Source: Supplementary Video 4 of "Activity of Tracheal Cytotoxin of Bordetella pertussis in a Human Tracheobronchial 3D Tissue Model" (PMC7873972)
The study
The authors grow human airway mucosa models from primary tracheobronchial epithelial cells and fibroblasts on a porcine small intestinal submucosa scaffold, at an air-liquid interface. They test what tracheal cytotoxin (TCT, a peptidoglycan fragment released by B. pertussis) and E. coli lipopolysaccharide (LPS), alone or together, do to the tissue.

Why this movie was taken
It is the recording before treatment of a model later given TCT plus LPS on its apical side; a matching movie was taken 24 h after addition. No toxin is present here. The model is pinned in a dish, submerged in medium at 37°C and filmed with a 40x water immersion objective and a high-speed camera. Single greyscale view, 640 by 480 pixels; no fluorescent marker is mentioned. The caption gives 10 s at 100 frames per second; the file has 1001 frames but only about 334 distinct ones, so the true sampling is uncertain. No scale bar or clock.

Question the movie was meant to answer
Before any toxin, where in the field do cilia move, and how fast and how regularly?

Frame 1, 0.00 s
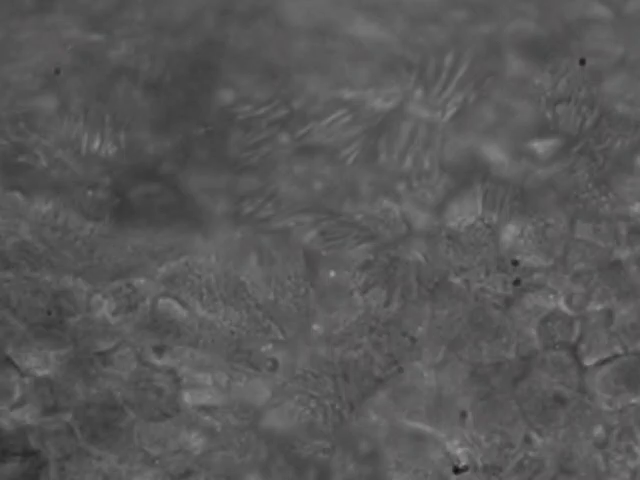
This is a human airway lining rebuilt in culture, with tracheobronchial epithelial cells over a fibroblast-seeded scaffold. Such an epithelium normally contains basal cells that renew it, secretory cells that supply mucus, and multiciliated cells whose apical cilia sweep that mucus along. In each motile cilium, dynein arms use ATP to slide neighbouring microtubule doublets and bend the shaft, giving a fast power stroke and a slower recovery stroke, typically around 10 per second or more near body temperature. Work in hamster trachea showed that TCT, acting together with LPS, leads to the loss of ciliated cells, probably through nitric oxide made by neighbouring secretory cells. This recording is the untreated baseline for testing that here.

The tissue is differentiated but patchily ciliated: several cells across the upper and central field carry tufts of parallel shafts, seen in unstained contrast, while many cells lower down show rounded or polygonal outlines without clear cilia. Those cells may be secretory or immature, or their cilia may be seen end-on or out of focus, since the surface is uneven. The tufts lean in different directions, which could reflect differing cell orientation, surface tilt or stroke phase. One frame cannot show which tufts beat; the next ones must.

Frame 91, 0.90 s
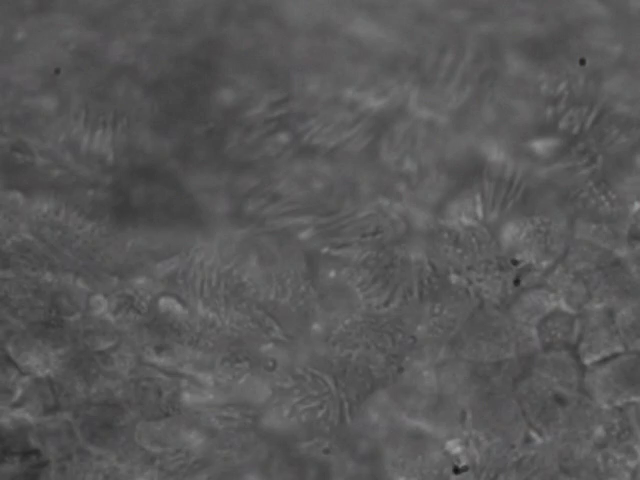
The multiciliated cells are actively beating, and fast. On the rounded cell right of centre, the shafts stay rooted at the apical surface while the tuft swings between nearly upright and a splayed fan about 19 times per second at the captioned frame rate. The upper tuft runs at a similar rate, and the group of shafts just below it at about 14. These rates fit the 8 to 25 per second given for airway cilia at 37°C (PMC7312665). Cilia within a tuft lean broadly together, as expected if fluid coupling and shared basal-body orientation align them, but neighbouring cells differ in posture and rate, so no tissue-wide wave is evident.

The stippled patches in the centre and lower centre also beat, as do tufts toward the left side and along the bottom, so ciliation reaches further than one frame suggested. Most polygonal cells at lower right show no beating. At about 0.84 s the whole epithelium shifts slightly; several upper tufts blur while a stippled patch sharpens, so this is a small change in tissue height or focus rather than newly activated cilia.

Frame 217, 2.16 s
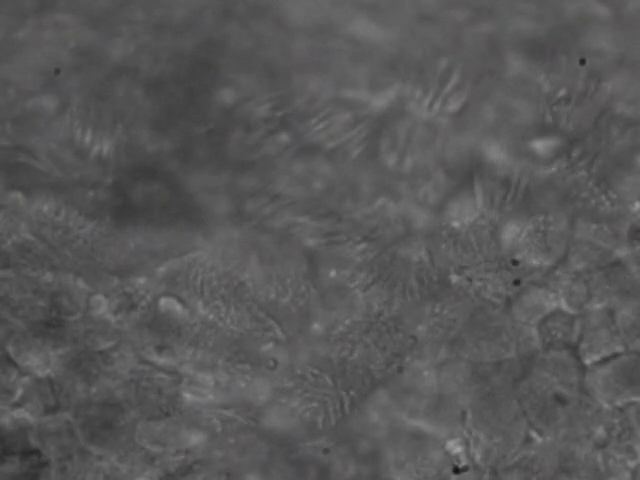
The same multiciliated cells keep beating, and none visibly starts or stops. On the rounded cell right of centre, the rooted shafts fade, splay and return at about 19 strokes per second, which fits repeated dynein-driven strokes rather than drift, and the upper tuft stays close to the same rate. In the lower centre, long curved shafts give way to a shorter, feathered array at about 17 per second, and the patch left of centre alternates between a comb and stippling at a similar rate as its cilia probably tilt through the focal plane. Active ciliation therefore clearly includes the lower centre.

The upper tufts stay somewhat blurred after the small tissue shift at 0.84 s, so their fading mixes stroke motion with a slightly changed focus; their beat rates do not drop.

The tufts do not change in step, suggesting local rather than tissue-wide coordination. One dark-bordered polygonal cell at lower right is not quite still: it flickers weakly about 9.6 times per second, perhaps from a few short or out-of-focus cilia. The larger cells below it show no clear beating. No drifting particle reveals net transport.

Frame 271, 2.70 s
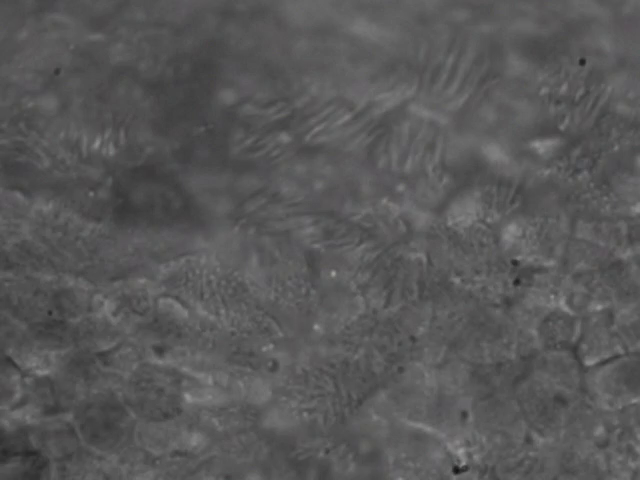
The multiciliated cells keep beating, and two of them show how regular the rhythm is. On the rounded cell right of centre, the fan splays, shortens, leans over and then returns at about 2.52 s to nearly its 2.16 s posture. The upper tuft likewise returns to short, crisp shafts at that time. At about 19 dynein-driven strokes per second in both cells, about seven strokes fit into that 0.36 s, so the same stroke phase comes round again. The match does not mean that the cells share one pacemaker: the upper tuft runs slightly faster.

By 2.70 s, tufts across the upper field look longer and crisper, while cell outlines sharpen at lower left and a polygonal border at right softens. The non-beating cells begin to shift together at about 2.68 s, so the tissue is moving back through focus. I therefore would not count this as recruitment of new cilia or tissue-wide synchrony; the tufts beat at the same rates before and during it.

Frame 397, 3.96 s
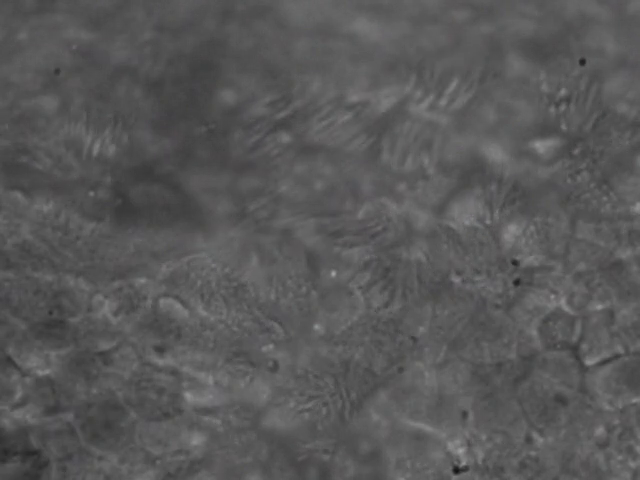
The multiciliated cells keep beating in the same places, but their strokes do not share one clock. The rounded cell's shafts lean over, stand upright, lengthen and splay about 19.0 times per second, while the upper tuft runs at about 19.3. The rounded cell looks similar at about 2.91 and 3.75 s, a gap of about 16 of its strokes; the upper tuft looks different at those two times, long shafts first, then short, strongly tilted ones. Each cell's cilia are probably coupled by the fluid around them, while neighbouring cells beat at their own rates.

Just below the upper tuft, a second group of shafts points the opposite way and beats more slowly, about 14 strokes per second. The two probably sit on differently tilted surfaces, so their projected lean need not mean opposing strokes, but the different rates show that these neighbours are not locked together. The epithelium finishes a small shift by about 2.8 s and partly settles back by 3.4 s, without changing the beat rates. The lower central array still rearranges, while the larger polygonal cells show no beating. No particle visibly travels, so net transport remains untested.

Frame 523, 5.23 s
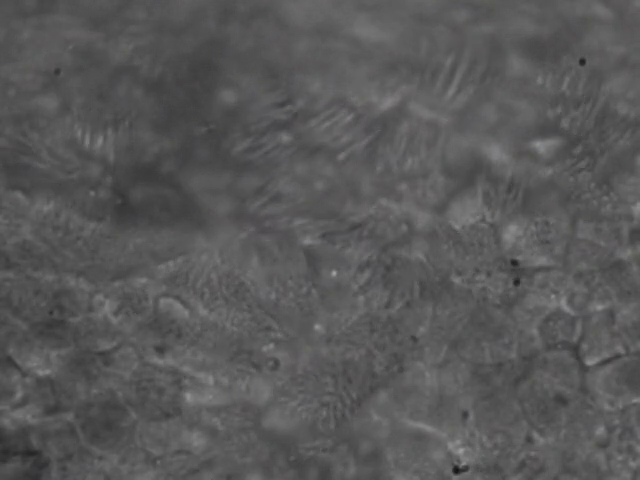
The multiciliated cells stay active across the upper and central field. In the group just below the upper tuft, shafts go from leaning to a more upright bundle, show brighter ends at 4.17 and 4.59 s, then fade by 5.23 s, while beating about 14 times per second. Its cilia are probably tilting through the focal plane as they bend.

The upper tuft lengthens from short, tilted shafts to long ones by 4.38 s and looks mostly long afterwards, while the rounded cell's cilia stand tall, lean, spread and shorten. The upper tuft is not slow: its cilia beat nearly 20 times per second throughout, the fastest rate among the main tufts. Its posture seems to linger only when it is viewed about every 0.21 s, in which close to four whole strokes fit. The rounded cell runs slightly slower, at about 19, so the two keep sliding past each other in phase.

In the lower centre, long curved shafts give way to shorter, finer ridges, so beating persists there at about 17 per second. The larger polygonal cells show no beating, and no particle travels, so mucus or fluid transport remains untested.

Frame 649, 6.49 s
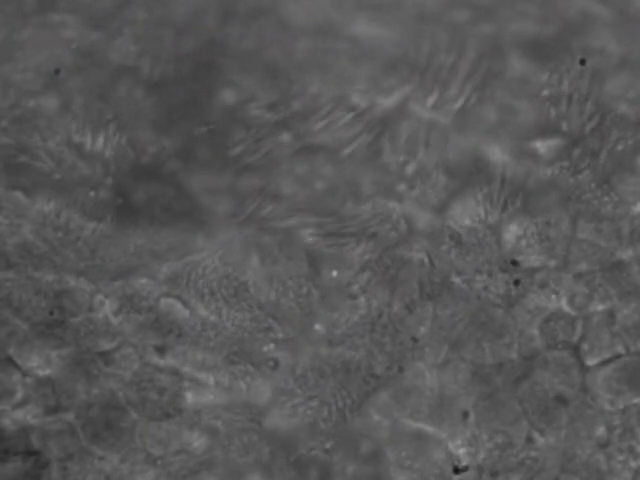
The multiciliated cells keep up their dynein-driven beating, with no change in pace. The upper tuft goes from long and nearly upright to short, crisp and tilted at 5.44 s, lengthens again, tilts sharply at 6.07 s and is nearly upright by 6.28 s. These are different phases of a stroke repeated about 19.5 times per second, rather than a change in cell health or activity.

The group just below repeatedly regains bright ends and loses them at about 14 strokes per second, while the rounded cell's fan leans, spreads and stands up by 6.49 s at about 19. Neighbours with such different rates cannot stay in step, so coordination is local, within each cell's tuft.

Across the centre, shafts lying almost along the surface also rearrange, at about 14 per second. Polygonal borders creep only very slowly sideways, so bulk tissue movement cannot explain these changes. The small dark specks near the rounded cell are probably dirt on the optics, because they sit in the same place in recordings of other models, so they say nothing about transport.

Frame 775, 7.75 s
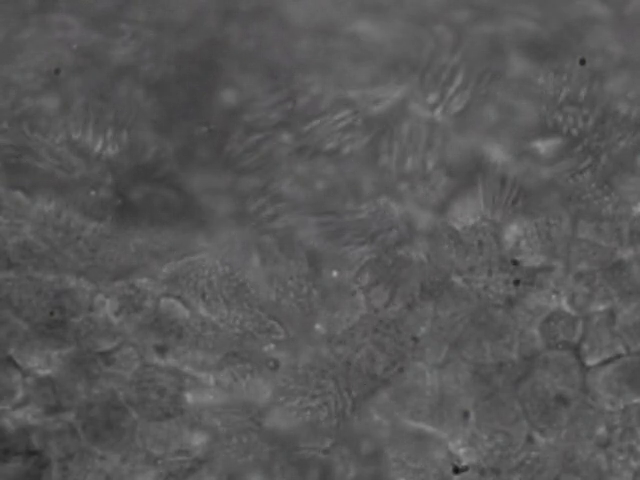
The multiciliated cells go on beating at steady rates. The upper tuft's shafts are long at 6.70 and 6.91 s, short and crisp at 7.12 s, long again, then short and bright at 7.75 s. The two short postures are 0.63 s apart, time for about twelve of its strokes at 19.3 per second, so the resemblance is one chance meeting of stroke phases and not a slower rhythm. It does not hold at every 0.63 s step.

The rounded cell's cilia stand tall at 6.70 to 6.91 s, almost vanish at 7.12 s, then return as a fan by 7.75 s, at about 19 strokes per second. At the upper right, a tuft alternates between shafts and bright dots, probably cilia tilting toward end-on view. Its rate is less clean, around 17 to 18 per second with slower parts, probably because more than one cell overlaps there. The larger polygonal cells show no beating, and transport remains untested.

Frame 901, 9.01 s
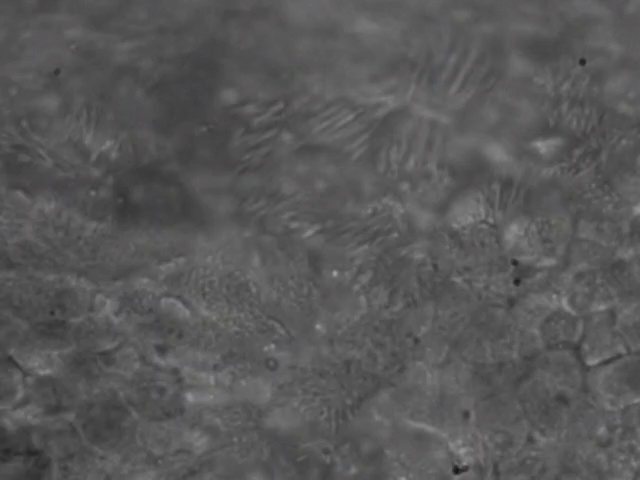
The multiciliated cells keep beating, and two neighbours pass through similar postures at similar moments without being locked together. The upper tuft is short and crisp at 7.75 and again near 8.38 s, with long shafts at 7.96 and 8.59 s. The rounded cell's fan also looks alike at 7.75 and near 8.38 s, and stands tall and splayed at 7.96 and 8.59 s.

Both cells beat a little over 19 times per second here, so each completes about twelve dynein-driven strokes in 0.63 s and comes back to nearly the same phase. Two independent cells with nearly equal rates would do this by themselves. The resemblance fades by 8.80 to 9.01 s, when the upper tuft looks long while the rounded cell's cilia lean and shorten, and the phase between the two slips during this stretch. The group just below, at about 14 strokes per second, joins neither.

The lower central array still rearranges from curved ridges to short shafts, at about 17 per second. The borders of the larger polygonal cells stay steady without beating.

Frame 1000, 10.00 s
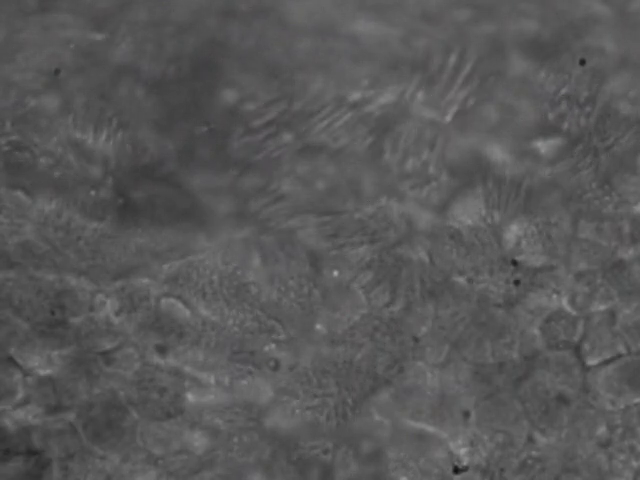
The multiciliated cells are still beating in the same places as the recording ends, so this untreated epithelium shows no loss of ciliary activity. Beating still covers about a third of the field, as it did at the start. On the rounded cell, the shafts are seen short, tall and fanned out between 9.17 and 10.00 s, phases of a stroke still repeated about 19 times per second. The upper tuft sharpens at the end and beats about 19.5 times per second, and the group just below it stays at about 14. None has sped up or slowed by more than about one stroke per second since the start.

Over the whole recording the upper tuft gains about five strokes on the rounded cell, so these neighbours run on independent clocks of nearly equal pace.

Shafts lying along the central surface lengthen and blur, and the lower central array keeps rearranging. The larger polygonal cells show no beating. The baseline is therefore patchy, fast and steady beating, regular within a cell's tuft but not locked between cells, with transport unresolved.

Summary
This rebuilt human airway epithelium carries patches of multiciliated cells among cells without visible cilia. In motile cilia generally, dynein arms slide microtubule doublets to bend each shaft, and many cilia beating together propel fluid and mucus.

Tufts of rooted shafts beat from 0.00 s to 10.00 s across the upper and central field, the lower centre, the left side and parts of the bottom edge, covering about a third of the field throughout. Each tuft keeps its own steady rate: about 19.5 strokes per second in the upper tuft, 19 on the rounded cell, 17 in the lower central array and 14 in the group just below the upper tuft. Similar postures, as at 2.16 and 2.52 s, recur when whole numbers of strokes have passed. The upper tuft still gains about five strokes on the rounded cell over 10 s, so the two are not locked. Small whole-tissue shifts at about 0.84, 2.7 and 3.3 s change focus, not beat rate. The larger polygonal cells at lower right show no clear beating, and no particle visibly travels, so clearance itself was not shown.

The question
The movie answers this largely. Where: in patches across the upper, central, left and lower central field and along parts of the bottom edge, but hardly among the polygonal cells at lower left and lower right. One small dark-bordered polygonal cell flickers weakly at about 9.6 per second. How fast: mostly 12 to 20 strokes per second, median about 16, with a few slow spots near 10. This assumes the captioned 100 frames per second; there is no clock, but no frame examined repeats its predecessor. Frames were examined at 50 per second, so rates near 30 would look the same as 20, but they exceed the 8 to 25 given for airway cilia at 37°C (PMC7312665). How regularly: very, in the best-resolved tufts, whose rates stay within about one stroke per second throughout. Regularity between cells is poor, because neighbours differ in rate.

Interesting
First, two adjacent groups at the upper right lean opposite ways and beat at about 19.5 and 14 strokes per second. Poorly aligned basal bodies and weak coupling between cells would both weaken net transport, but surface tilt could mimic the opposite lean. Confidence is high for the rates and low for misalignment. Staining basal feet or planar polarity proteins, and tracking beads, would test it.

Second, rates differ about twofold across one field, yet each is stable. Cells may differ in maturity, calcium or load from mucus. Confidence is moderate to high for the spread and low for the cause. Other untreated models from the same study differ too, with typical rates near 9 to 10 in two and 15 in another at the same nominal frame rate, so each model needs its own baseline. Calcium imaging, and filming in more viscous medium, would separate these causes.

Third, non-beating cells cluster rather than scatter among ciliated ones. They could be secretory, basal or still differentiating. Confidence is moderate for the patchiness and low for identity. Staining for acetylated tubulin, MUC5AC and KRT5 would identify them. This matters because, if secretory cells relay TCT injury through nitric oxide, ciliated cells beside them might fail first. In the matching 24 h movie, motion at beat rates above the same threshold covers only about 3% of the field, but mucus, focus and field choice may contribute, so matched maps of the same cells are needed.

